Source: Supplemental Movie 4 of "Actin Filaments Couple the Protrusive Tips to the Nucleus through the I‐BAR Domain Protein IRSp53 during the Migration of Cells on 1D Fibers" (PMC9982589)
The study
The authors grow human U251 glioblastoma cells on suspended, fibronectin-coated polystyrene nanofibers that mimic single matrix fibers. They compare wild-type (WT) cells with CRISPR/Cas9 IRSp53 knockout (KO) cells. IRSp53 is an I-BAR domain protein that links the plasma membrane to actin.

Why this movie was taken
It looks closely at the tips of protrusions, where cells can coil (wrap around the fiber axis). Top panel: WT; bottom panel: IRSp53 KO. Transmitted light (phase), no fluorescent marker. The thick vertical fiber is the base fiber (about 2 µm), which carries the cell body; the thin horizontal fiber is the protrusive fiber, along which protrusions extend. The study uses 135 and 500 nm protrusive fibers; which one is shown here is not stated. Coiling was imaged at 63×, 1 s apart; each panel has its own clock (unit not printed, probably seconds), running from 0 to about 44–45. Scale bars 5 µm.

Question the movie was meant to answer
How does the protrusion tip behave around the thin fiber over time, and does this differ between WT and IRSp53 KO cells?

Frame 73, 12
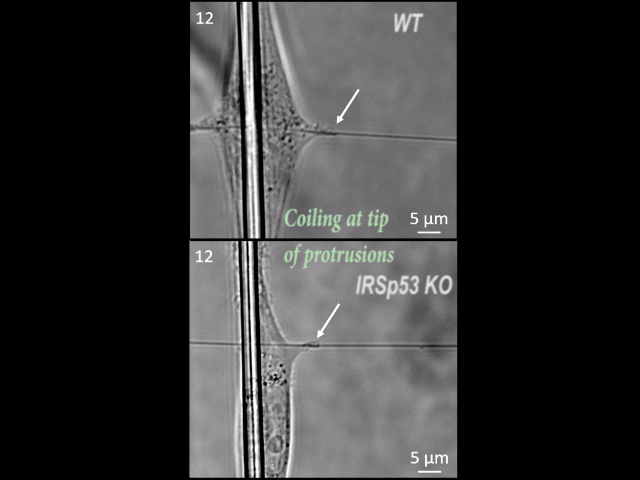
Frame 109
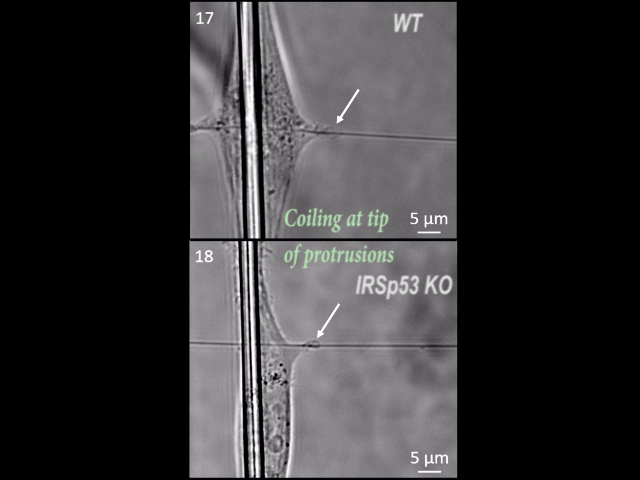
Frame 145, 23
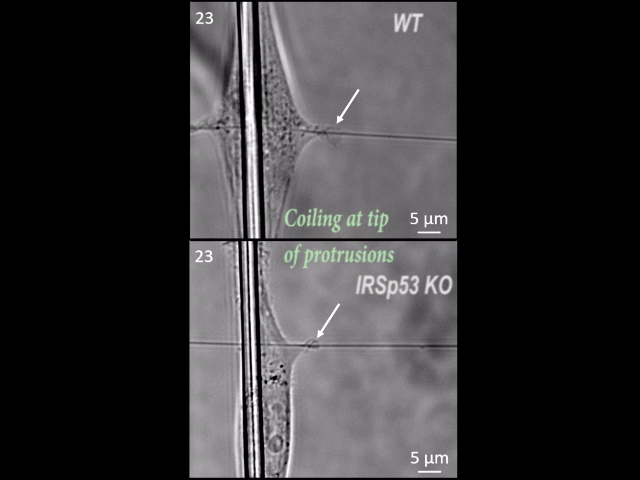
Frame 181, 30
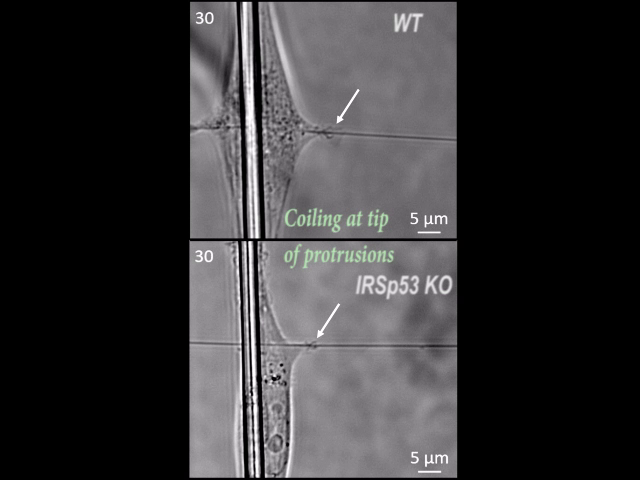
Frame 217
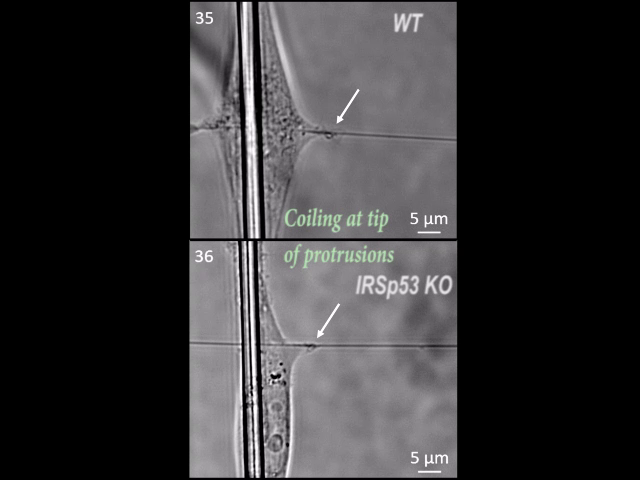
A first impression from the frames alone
KO tip membrane shifts from one side of the fiber to the other through oblique strands that span the axis. Seen: a thin edge lifts on one side (about clock 09), becomes an arch about 1 µm high (18 to 23), breaks into oblique strands spanning the fiber (26 to 30), and that side is clear by about 34 while a small loop sits on the cell-body side. Inference: a sheet without IRSp53 may still slide partly around the fiber, so IRSp53 might set coil size rather than the ability to coil. A tail already lay on the cell-body side at the start, so arch collapse beside a growing tail remains an alternative. There is one KO cell.

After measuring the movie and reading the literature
Knockout cell tips still wrap around thin fibers
In the one knockout cell shown, the tip opens a small fold at a thin fiber and closes it again with strands lying across the fiber, a smaller version of the normal coiling cycle that the authors already reported for cells without IRSp53.

The test that would decide the first reader's inference, following a membrane edge around the fiber in three dimensions, cannot be run on these movies. The nearest substitute came out against it.

When a cell sends a protrusion along a thin suspended fiber, its tip repeatedly opens into a thin sheet that wraps the fiber and then closes; the authors call this a coiling cycle. Here one event in one IRSp53-knockout cell was examined.

The shape sequence is real. The file holds about 46 distinct images at about 1 s spacing, and the bare fiber moves within 0.06 µm. With bare fiber subtracted, contrast above the axis is zero for five images, reaches 0.82 µm by image 16, stays there to image 28, and is zero from image 35. The same measure on bare fiber beside the tip is zero throughout. The pictures show a closed arch, two oblique strands, strands lying across the axis in images 28-31, then a dark body just below the axis, a small loop on the cell-body side, and a dark spindle like that at the start.

A transfer from one side to the other is not shown. Membrane on the cell-body side was extending while the arch stood: 0.49 µm from image 10, 0.71 µm from image 24. In the distal columns the darkest feature lay below the axis from image 18 and darkened in place; nothing was tracked crossing from above. I therefore favour two-sided opening with uneven closing (about 55% separate folds, 35% an edge passing around). Transmitted light does not tell which strand is nearer, and the arch is four pixels high.

That knockout cells still coil, with smaller width, is the source paper's own result: full cycles and maxima with n=30 per group in Figure 3B, and rescue in Figure 6A. Figure 3A already shows a knockout cell with an arch on one side and then a fold on the other; it looks like this cell, so it is not an independent repeat. My summed width, about 1.5 µm, sits at the low end of the plotted knockout values. WT widths could not be measured reliably. None of five other movies resolves a knockout tip on a fiber.

Light-sheet volumes in myoblasts show ruffles rotating in both directions with partial turns. What is left as new is a descriptive detail: how one knockout fold closes. Cause, and any role of IRSp53 in circumferential motion, are untested. Low novelty.

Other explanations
1. Arch retracts while a separate fold on the cell-body side persists and grows. For: lower membrane at 0.49 µm from image 10 and 0.71 from image 24 while the arch stood at full height; the dark lower body was already below the axis from image 18; a tail lay there from the start. Against: strands in images 28-31 look continuous across the axis. About 55% for the closing phase.
2. A continuous edge sweeps around the fiber to the cell-body side (first reader). For: strands across the axis while the upper part shrinks and the lower body darkens. Against: all points under 1; no tracked feature crosses from above to below; transmitted light cannot say which strand is nearer. About 35%.
3. Focus change, drift or display artefact. Against: fiber stable to 0.06 µm, null zero in every image, smooth change over more than 20 images. About 2%.
4. Twist of an internal actin core, as in filopodia (PMC8960877). No actin label; untested. About 8% as the driver.

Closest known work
Nearest: PMC9982589 (source, opened): same KO cells, same coiling cycle, reduced width, rescue. It measures width only. Left as new: the second-by-second closing shapes in one KO tip, already partly visible in its Figure 3A.
PMC10497540 (opened at passages): light-sheet volumes of C2C12 protrusions on a 200 nm fiber show ruffles rotating in both directions, including partial turns (0 to pi, 0 to 1.4 pi); it says its curved-protein model can explain reduced coiling with less IRSp53. Differs: no IRSp53-KO volumes in the passages read.
PMC8960877 (opened for word search only, no match; abstract): filopodia rotate and coil by twist of the actin core; a different structure.
The 2019 and earlier coiling papers cited by the authors were not found by my searches and are unchecked.

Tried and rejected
Darkness sum over a wide band: lower-side null contaminated by background shading (0.3-1.1 against a tip signal up to about 2.8 during the event). First extent measure: lower null invalid, up to 1.79 µm, because control columns lay over a dark blotch; repeated next to the tip with a zero null. Darkest-point tracking to follow one edge around the fiber: no crossing from above to below was found; in distal columns the darkest point stays below the axis in images 18-36. It follows only the darkest strand, so it does not exclude a fainter edge crossing, but it counts against the shift. WT extent: null failed (up to 1.96 and 1.74 µm), so no WT numbers are used and no KO-WT size comparison is made from this movie. Same-cell identity with Figure 3A is judged by granules and outline, not by a frame match.

